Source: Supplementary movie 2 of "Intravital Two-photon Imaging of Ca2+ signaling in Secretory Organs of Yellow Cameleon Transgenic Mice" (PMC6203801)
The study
The authors use transgenic mice carrying the genetically encoded calcium sensor Yellow Cameleon 3.60 (YC3.60) and two-photon microscopy to follow intracellular calcium in the pancreas, salivary gland and lacrimal gland, both in isolated organs and in living animals.

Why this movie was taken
It is part of testing the sensor in isolated organs. A secretory lobe of pancreas, dissected from a YC3.60 mouse and perfused with saline, is treated with the calcium ionophore ionomycin (10 µM, 4 min according to the methods); the word "Ionomycin" is printed on the image in part of the movie. Single panel, pseudo-coloured by FRET ratio (YFP/CFP emission, 830 nm excitation): blue is low, red is high, colour bar from about 0.9 to 2; a higher ratio reports higher calcium. Per the methods, images were taken at about 1 frame per second for 8 min with a 25x objective, within 10 µm of the surface. A scale bar (apparently 50 µm) and a clock are printed in the frames but are hard to read.

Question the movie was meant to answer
Does the FRET ratio in the pancreatic lobe change when ionomycin is applied, and if so, when, where and for how long?

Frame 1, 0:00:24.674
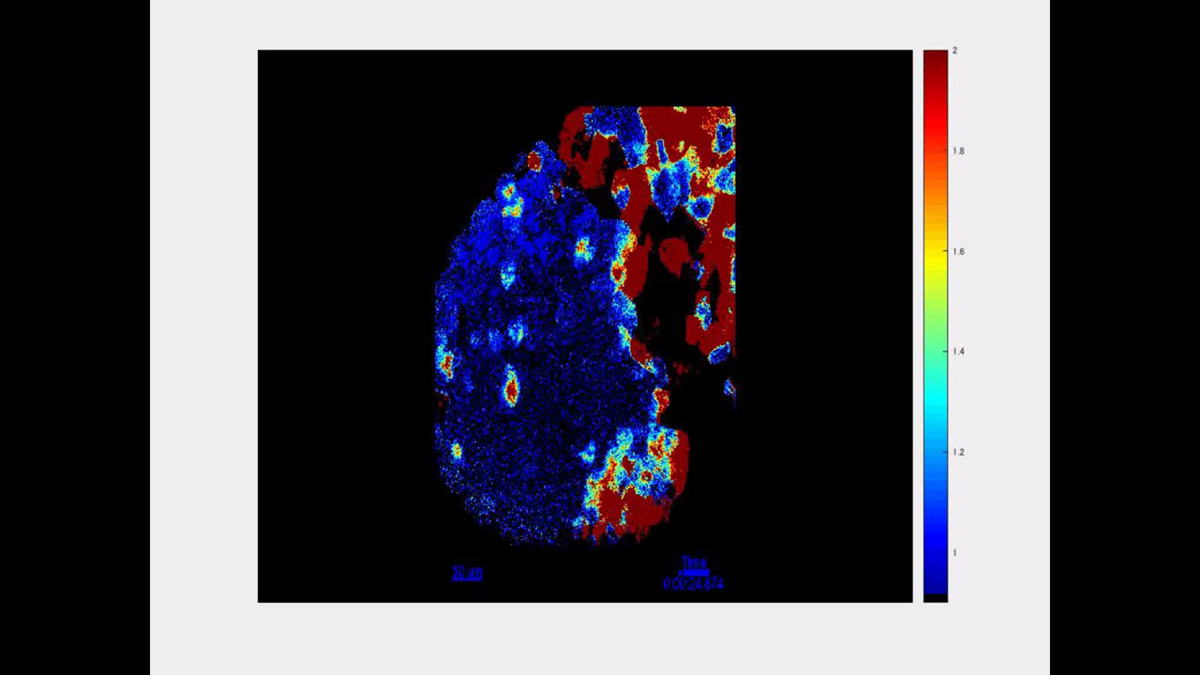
This lobe of exocrine pancreas is mostly acini, clusters of acinar cells that make digestive enzymes and empty them into small ducts, with stroma and vessels in between. In acinar cells generally, acetylcholine or cholecystokinin triggers IP3-driven calcium release from the ER, starting near the apical pole, and the rise drives zymogen exocytosis; SERCA and plasma-membrane pumps then restore low calcium. YC3.60 follows this because calcium-bound calmodulin folds onto its M13 peptide, bringing CFP and YFP closer and raising FRET. Ionomycin bypasses the receptors, carrying calcium across the plasma membrane and out of stores, so it tests whether the sensor, in these cells, can report a forced rise.

No ionomycin label is shown yet, so this is probably the baseline. Most of the main lobule is at rest, as expected where pumps hold cytosolic calcium low: its upper acini read about 0.9–1.0, and the rest sits at or below the display floor near 0.9, so a small first rise there could go unseen. A few isolated cell-sized spots reach 1.4 to 2, perhaps spontaneously active or injured cells, or another cell type. Much of the neighbouring tissue along one flank and at the lower corner is already at the top of the scale. Dissection damage could have loaded those cells with calcium, but autofluorescence or weak CFP could also inflate the ratio, and saturated areas cannot reveal a further rise. Some low-ratio pockets inside that tissue, near 1.0–1.1, still could. The resting lobule is the most informative region.

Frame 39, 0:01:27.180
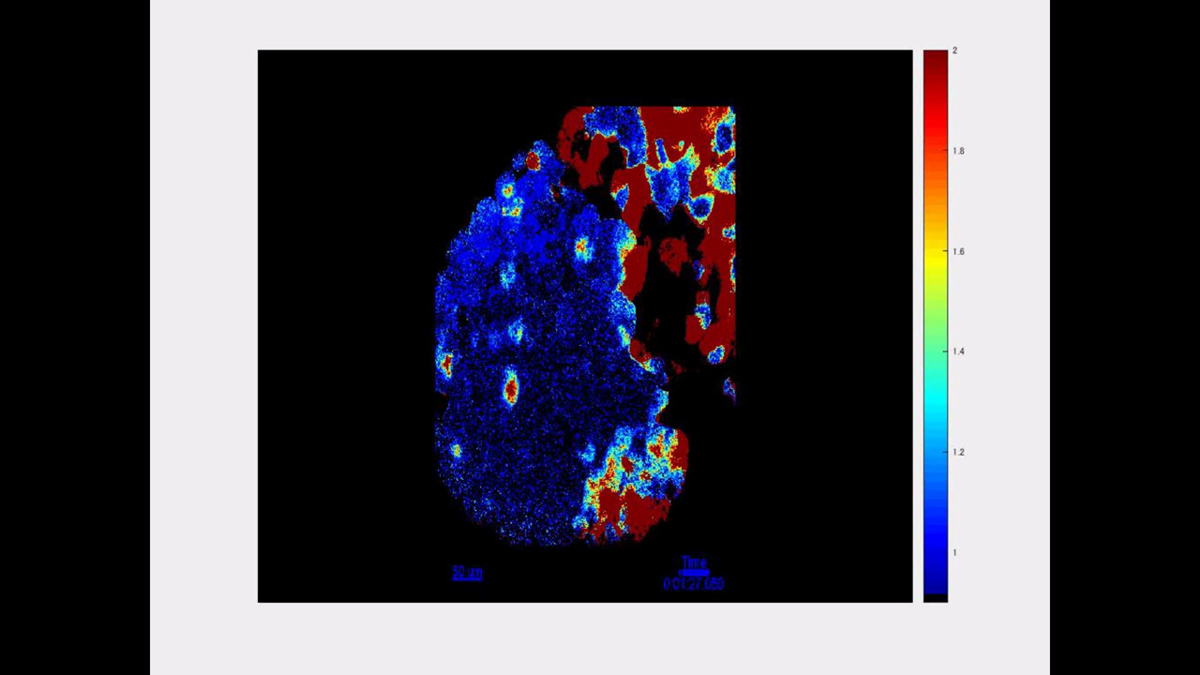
The lobule is still holding its resting calcium, and no ionomycin label has appeared, so this minute extends the probable baseline. Two small sites on the lobule's margin, facing the neighbouring tissue, start near the top of the scale, fall within one 12-second image step, and settle by about 0:50 at roughly 1.0–1.1, where they stay. Because adjacent structures keep their shape and ratio and the lobule does not shift sideways, cells clearing a spontaneous calcium rise, probably through SERCA and plasma-membrane pumps, are a likelier cause than movement, although bright neighbouring tissue slipping over the margin remains possible. If it is clearance, the sensor follows calcium downward as well as up, and some high spots at baseline were real, reversible signals.

The isolated spots inside the lobule, including the spindle-shaped one, barely change. A minute of steady high ratio argues against brief spiking, although spikes shorter than the 12-second step would be missed, and favours injured cells, a different cell type or an optical offset. The upper acini edge toward 1.0, a drift too small to call a response. The saturated tissue remains uninformative.

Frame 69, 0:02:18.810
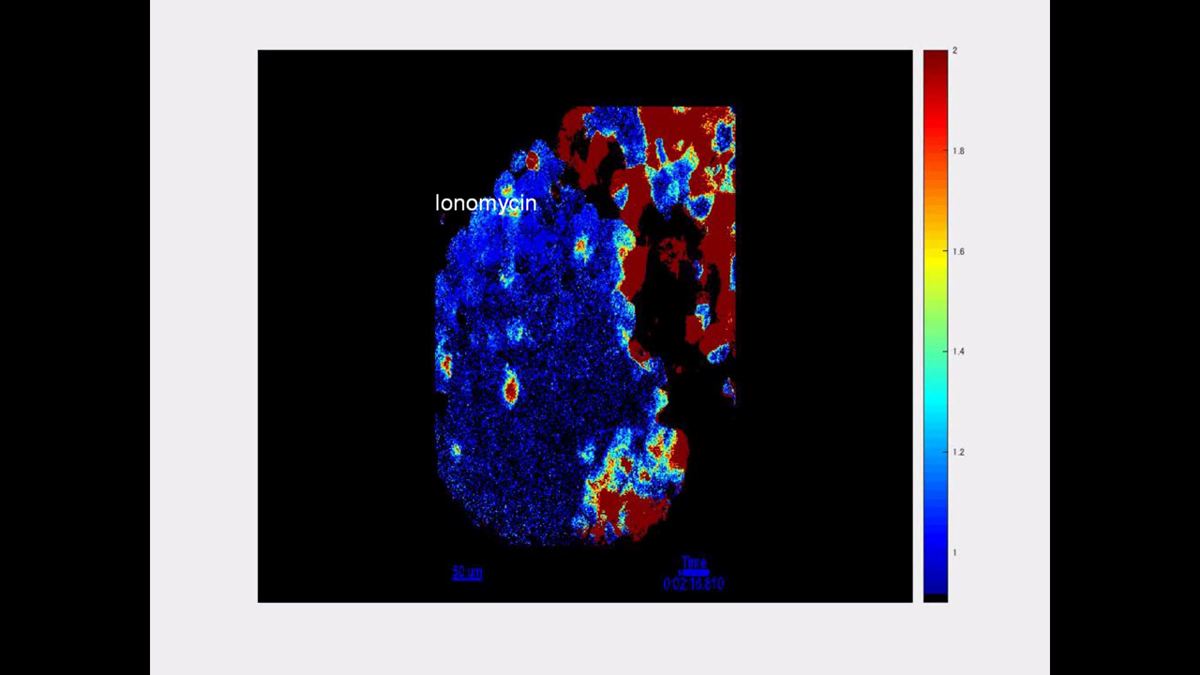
Ionomycin has now been introduced, going by the label, which first appears in this image (clock about 2:16.8), but the acinar cells have not yet undergone a clear calcium rise. Most of the lobule still reads about 0.9–1.0, much of the interior at the display floor, and the spindle-shaped cell and other isolated high spots hold their earlier ratios. The only hint of change is in the upper acini and along the outer free edge, where the ratio creeps up to about 1.0, including a faint strip between two of the high spots. This continues the small drift that began before the label, so it cannot be credited to the drug.

A lag is expected: ionomycin must arrive with the perfusate, enter the tissue and partition into membranes, and calcium pumps probably offset the first leak. If delivery limits the response, superficial, exposed acini should rise before deeper ones. The unchanged lobule gives a usable pre-response baseline.

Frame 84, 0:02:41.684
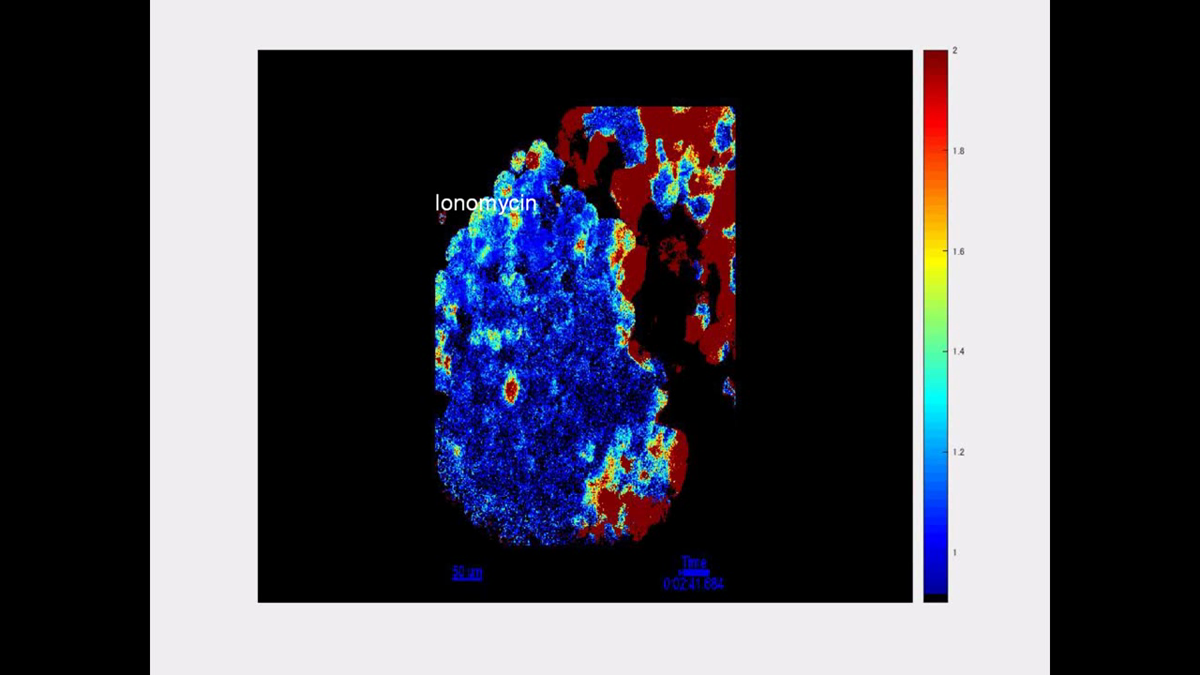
The acinar cells are now beginning to load with calcium, the first change clearly larger than the earlier drift. It is already visible at 2:29, one image after the label appeared, and builds by 2:41. It is largest at exposed surfaces: acini along the outer free edge climb from about 0.95 to 1.1–1.3, those at the tip to about 1.2–1.4, and parts of the margin facing the neighbouring tissue to 1.4–1.6. The interior lifts only to about 0.95–1.05, and its deeper part beside the lower neighbouring tissue lags most.

This edge-first pattern fits the delivery-limited entry suggested before, with ionomycin probably reaching surface membranes first and its leak starting to outrun the pumps there. The deeper acini start at the display floor, however, so their first rise may be hidden. Edge cells stressed by dissection might also pump less well. Neighbouring acini rise unequally, so uptake or clearance probably differs from cell to cell.

One small site on the margin facing the neighbouring tissue, which was high at the start of the baseline, flares to the top of the scale at 2:29 and is back near 1.3 by 2:41. This is faster than the general load, and could be a brief calcium transient or bright tissue moving over it.

A low-ratio patch within the neighbouring tissue rises from about 1.1 to 1.3, so part of that tissue can respond. The spindle-shaped cell stays high and unchanged.

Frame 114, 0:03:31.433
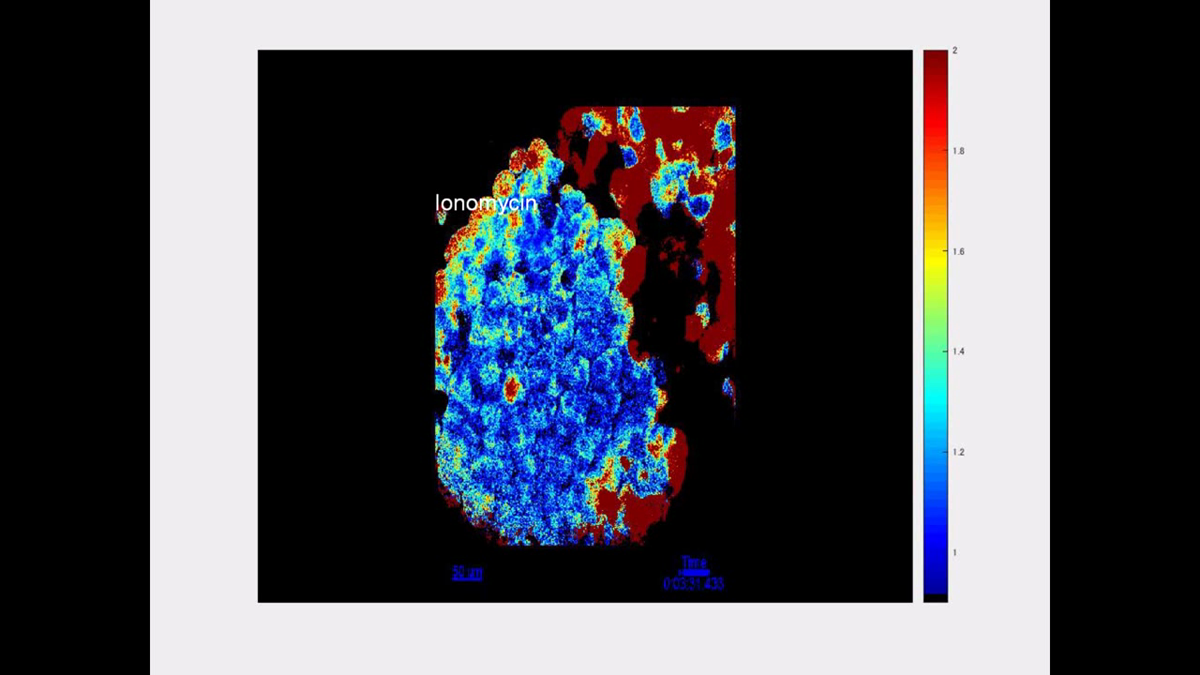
The acinar cells' calcium load is now spreading through the whole lobule, as ionomycin entry and store leak probably outpace the pumps in deeper cells too. Over about 50 seconds the outer free edge climbs steadily to about 1.5, its brightest acini to 1.8, while interior acini rise gradually to roughly 1.05–1.2. The part beside the lower neighbouring tissue still trails near 1.0. This widening, edge-to-interior gradient supports delivery-limited entry; a coordinated, receptor-driven wave would usually cross coupled acini faster.

The interior rise is a mosaic, with neighbouring cells or acini differing, so local uptake or clearance probably varies.

Cells on the margin facing the neighbouring tissue behave differently, with brief flares on top of the load. Two sites on the upper stretch jump to about 1.7 at 2:54 and fall back to 1.3 by 3:18, and the lower spot flares again at 3:06, now falling only to about 1.4. Each lasts roughly 12–25 seconds and the interior shows none. Store release followed by pump clearance could explain this; the lobule does not slide sideways, but bright neighbouring tissue slipping over its margin could contribute. The spindle-shaped cell remains high, so it cannot report any added load.

In the neighbouring tissue, a large low-ratio patch jumps from about 1.0 to 1.6 as saturated signal spreads into it, so calcium and movement cannot be separated there.

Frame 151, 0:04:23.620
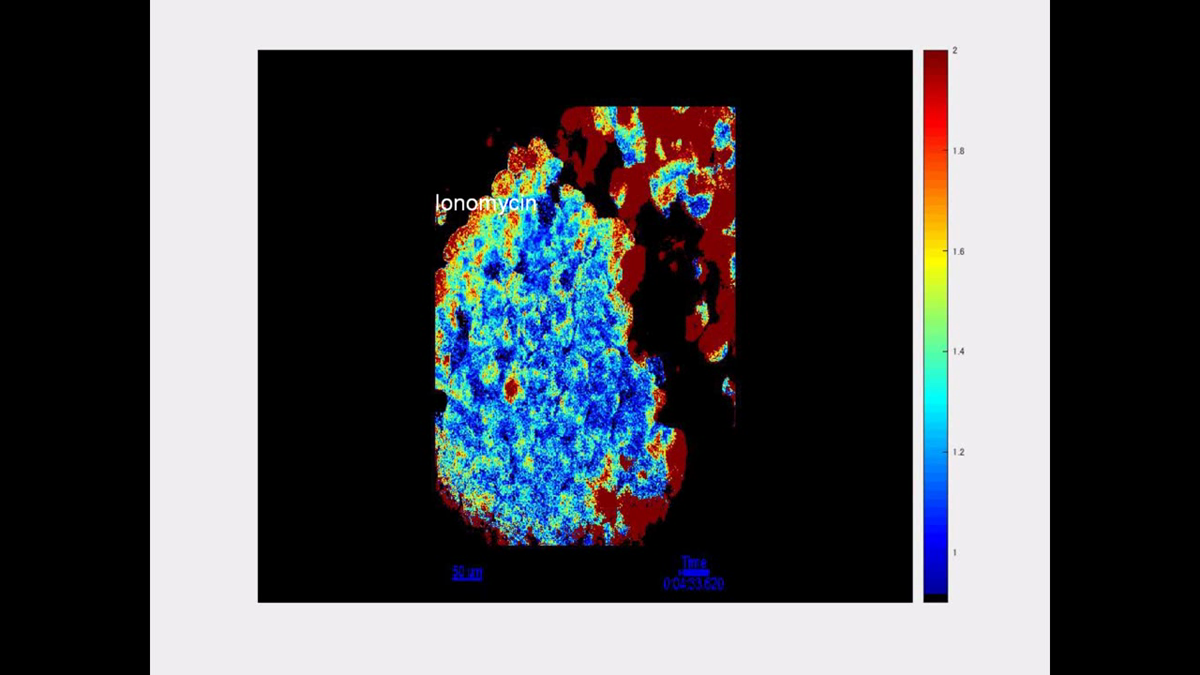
The acinar cells keep accumulating calcium, and the interior is now the part gaining visibly. Interior acini climb gradually from roughly 1.05–1.2 to 1.15–1.25, with no synchronous jump, and the high-ratio zone along the outer free edge broadens inward. The edge itself gains little more, averaging about 1.6; individual spots reach the top of the scale, where display ceiling, and perhaps sensor saturation, may hide a further rise, but most of the edge does not. The lower flank still trails near 1.1, and some patches remain near 1.0, so the mosaic persists. A sustained rise without overall recovery fits continued ionomycin-driven entry better than a single emptying of stores, which pumps would normally clear.

Cells on the upper margin facing the neighbouring tissue flare again, one whole acinus-sized patch jumping from about 1.45 to 1.8 at 3:43, then ease within about 25 seconds to around 1.45–1.55. Repeated brief transients on top of the steady load would explain this, although bright tissue moving at the border could contribute. In the neighbouring tissue, some low-ratio patches change shape and merge, and a large one falls to about 1.2 and climbs again, so movement is plausible there. Another keeps roughly its place and rises smoothly to about 1.45, which is better evidence that some of those cells also load calcium.

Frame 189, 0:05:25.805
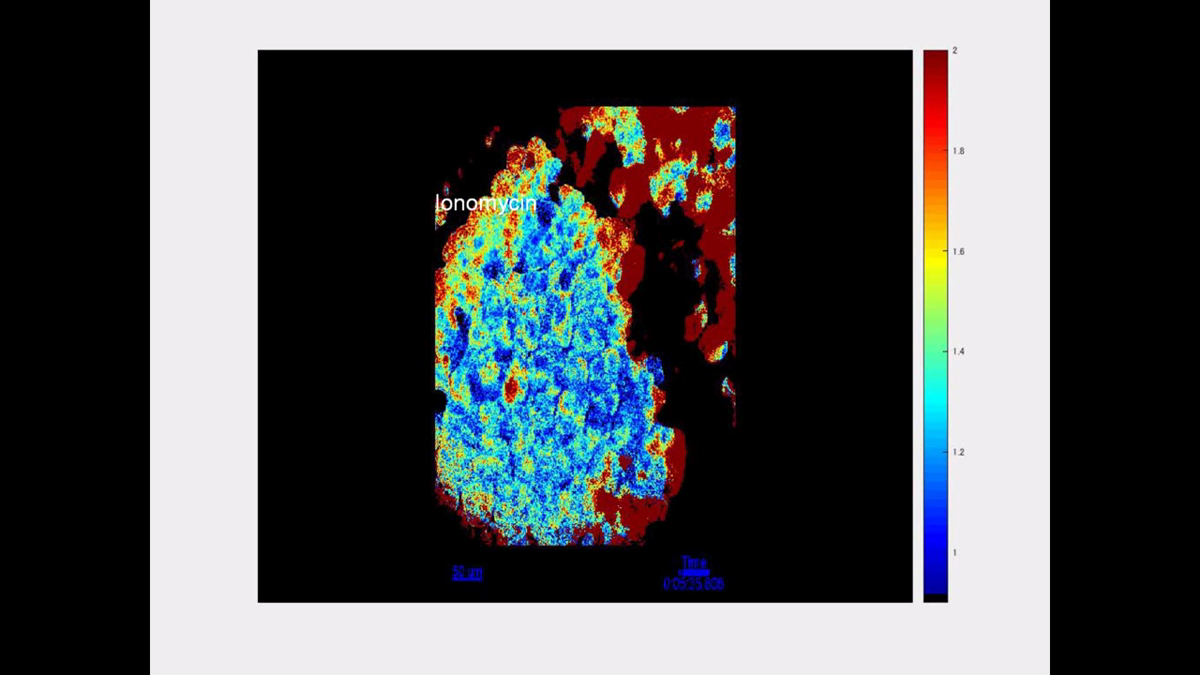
The acinar cells are still gaining calcium, with no overall recovery more than three minutes after the ionomycin label appeared, so entry and store leak probably still exceed pump clearance. The gain is slowing: the interior creeps from about 1.15–1.25 to 1.2–1.3, again without a synchronous step, while acini behind the outer free edge reach about 1.4–1.5 and the edge itself levels off near 1.6. The gradient therefore persists, and the flank beside the lower neighbouring tissue still trails near 1.1.

One acinus at the lobule's tip eases from about 1.6–1.65 to 1.5, so it may be clearing some calcium, while the acini beside it hold or still rise. Between two tip acini, a cell that has been at the top of the scale since the baseline starts to go dark at the end of this interval. It passes through no intermediate ratios, which suggests loss of sensor or movement out of the plane rather than calcium clearance. Several acinus-sized patches stay near 0.95–1.1; they may be vessels, stroma or weakly expressing cells rather than resistant acini.

In the neighbouring tissue, the patch that keeps its place creeps up to about 1.5, having risen along with the lobule, which supports calcium loading there. A smaller low-ratio pocket jumps abruptly from about 1.1 to 1.55 and shrinks, so movement may contribute in its case.

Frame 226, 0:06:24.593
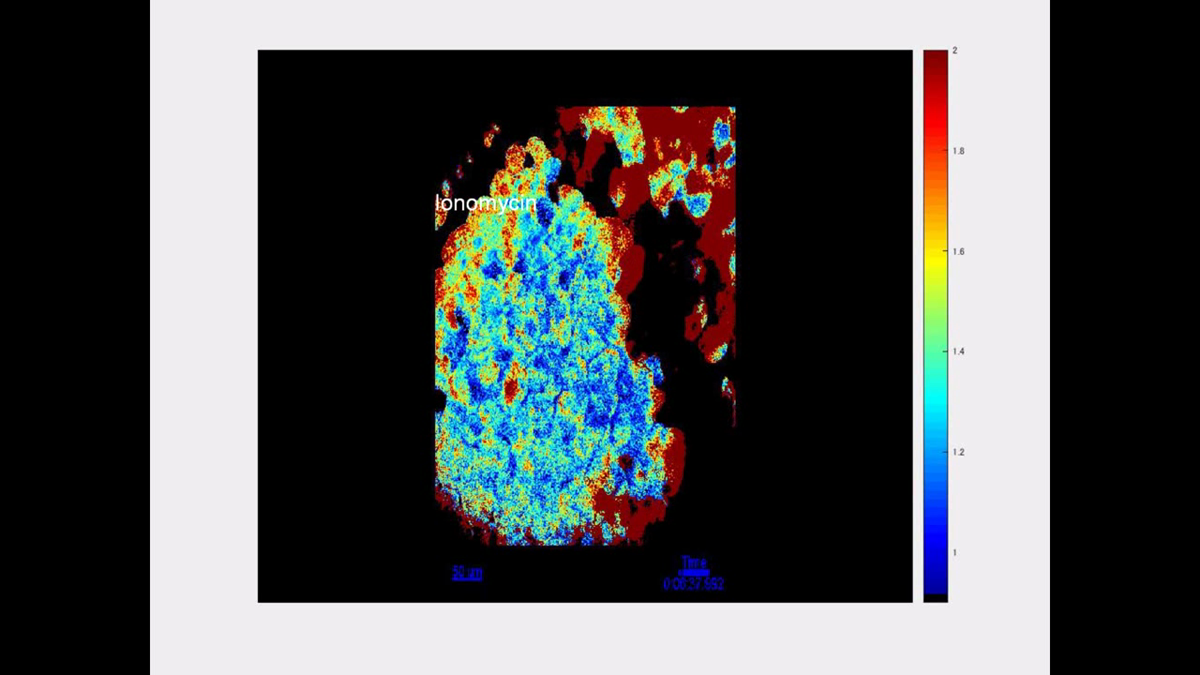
The acinar cells now seem close to a plateau, holding a raised calcium load in which ionomycin-driven entry and store leak are probably nearly balanced by the pumps. Interior acini gain little, staying around 1.2–1.35. The outer free edge remains highest at roughly 1.6, with spots to 1.8, and the flank beside the lower neighbouring tissue still trails near 1.15. Because this gradient outlasts several minutes of exposure, slow delivery alone explains it less well; edge cells may also be leakier or pump less effectively, and depth could bias the ratio.

One tip acinus continues to ease, to about 1.45, but the lobule shows no general recovery. The ionomycin label remains on, although a four-minute application starting when it appeared would just have ended.

The saturated cell between the tip acini is gone within about half a minute, leaving a dark gap, and a second saturated cell, in the lower neighbouring tissue, begins to go dark too. Both were at the top of the scale from the start, so these may be already injured cells losing their sensor as membranes fail; calcium overload can drive plasma-membrane rupture in acinar cells (PMC10380776). Detachment or movement out of the plane is also possible, and no viability dye decides it.

In the neighbouring tissue, the low-ratio pocket that had jumped to about 1.55 returns to about 1.2 and enlarges. Calcium clearance is possible, but shifting tissue is at least as likely.

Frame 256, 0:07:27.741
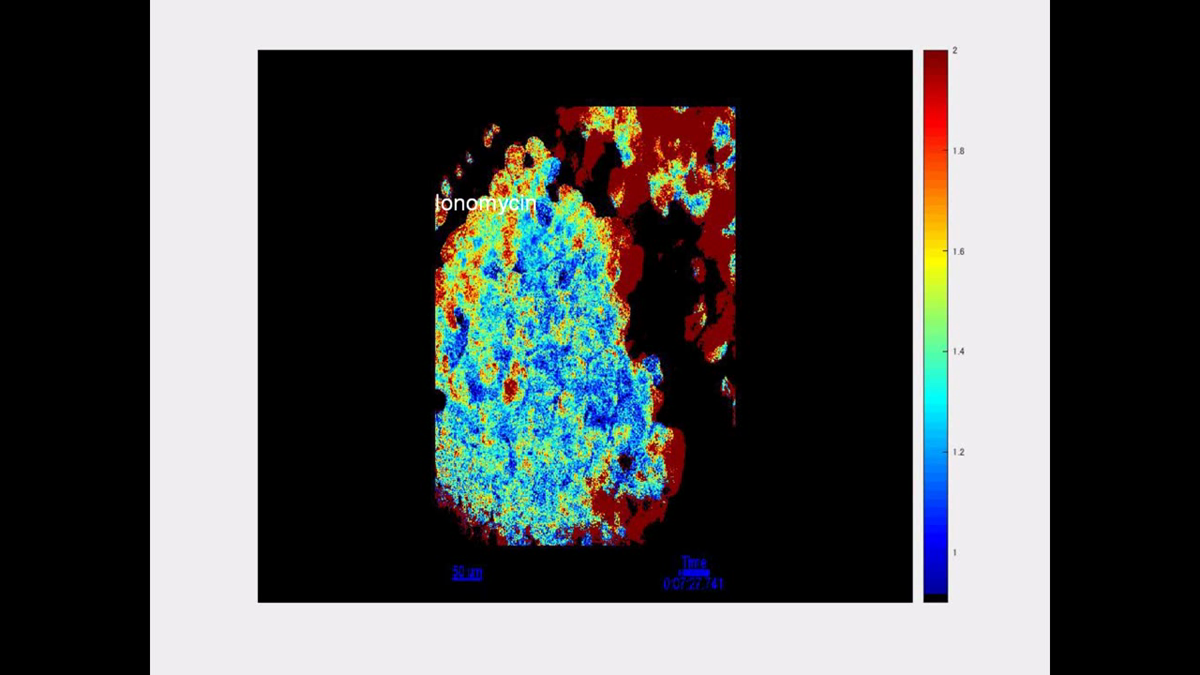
The acinar cells hold their raised calcium over these last 50 seconds, which supports the plateau suggested before. Interior acini stay near 1.25–1.35, gaining only about 0.02, and the outer free edge remains at about 1.6. Because the interior sits well below the top of the scale, its levelling off probably reflects leak balanced by pumping rather than a display ceiling; the edge has also levelled below the ceiling on average, although its brightest spots are clipped.

The load has now lasted about five minutes since the label appeared. If the stated four-minute application has ended, the acini have not begun to recover; only the one tip acinus keeps easing, to about 1.4. Ionomycin is lipophilic and may remain in membranes after washout, but the label is still on, so the drug may also still be flowing. The label also stays on to the end in the paper's other pancreatic movie, so it may mark only the start. In the intestinal epithelium of mice with this sensor, by contrast, ionomycin gave a transient rise (PMC5159486).

The flank beside the lower neighbouring tissue still trails and the spindle-shaped cell is unchanged. The saturated cell in the lower neighbouring tissue goes on darkening, probably losing sensor or leaving the plane. A low-ratio patch in the neighbouring tissue stays near 1.55, without clearance, while others still change outline.

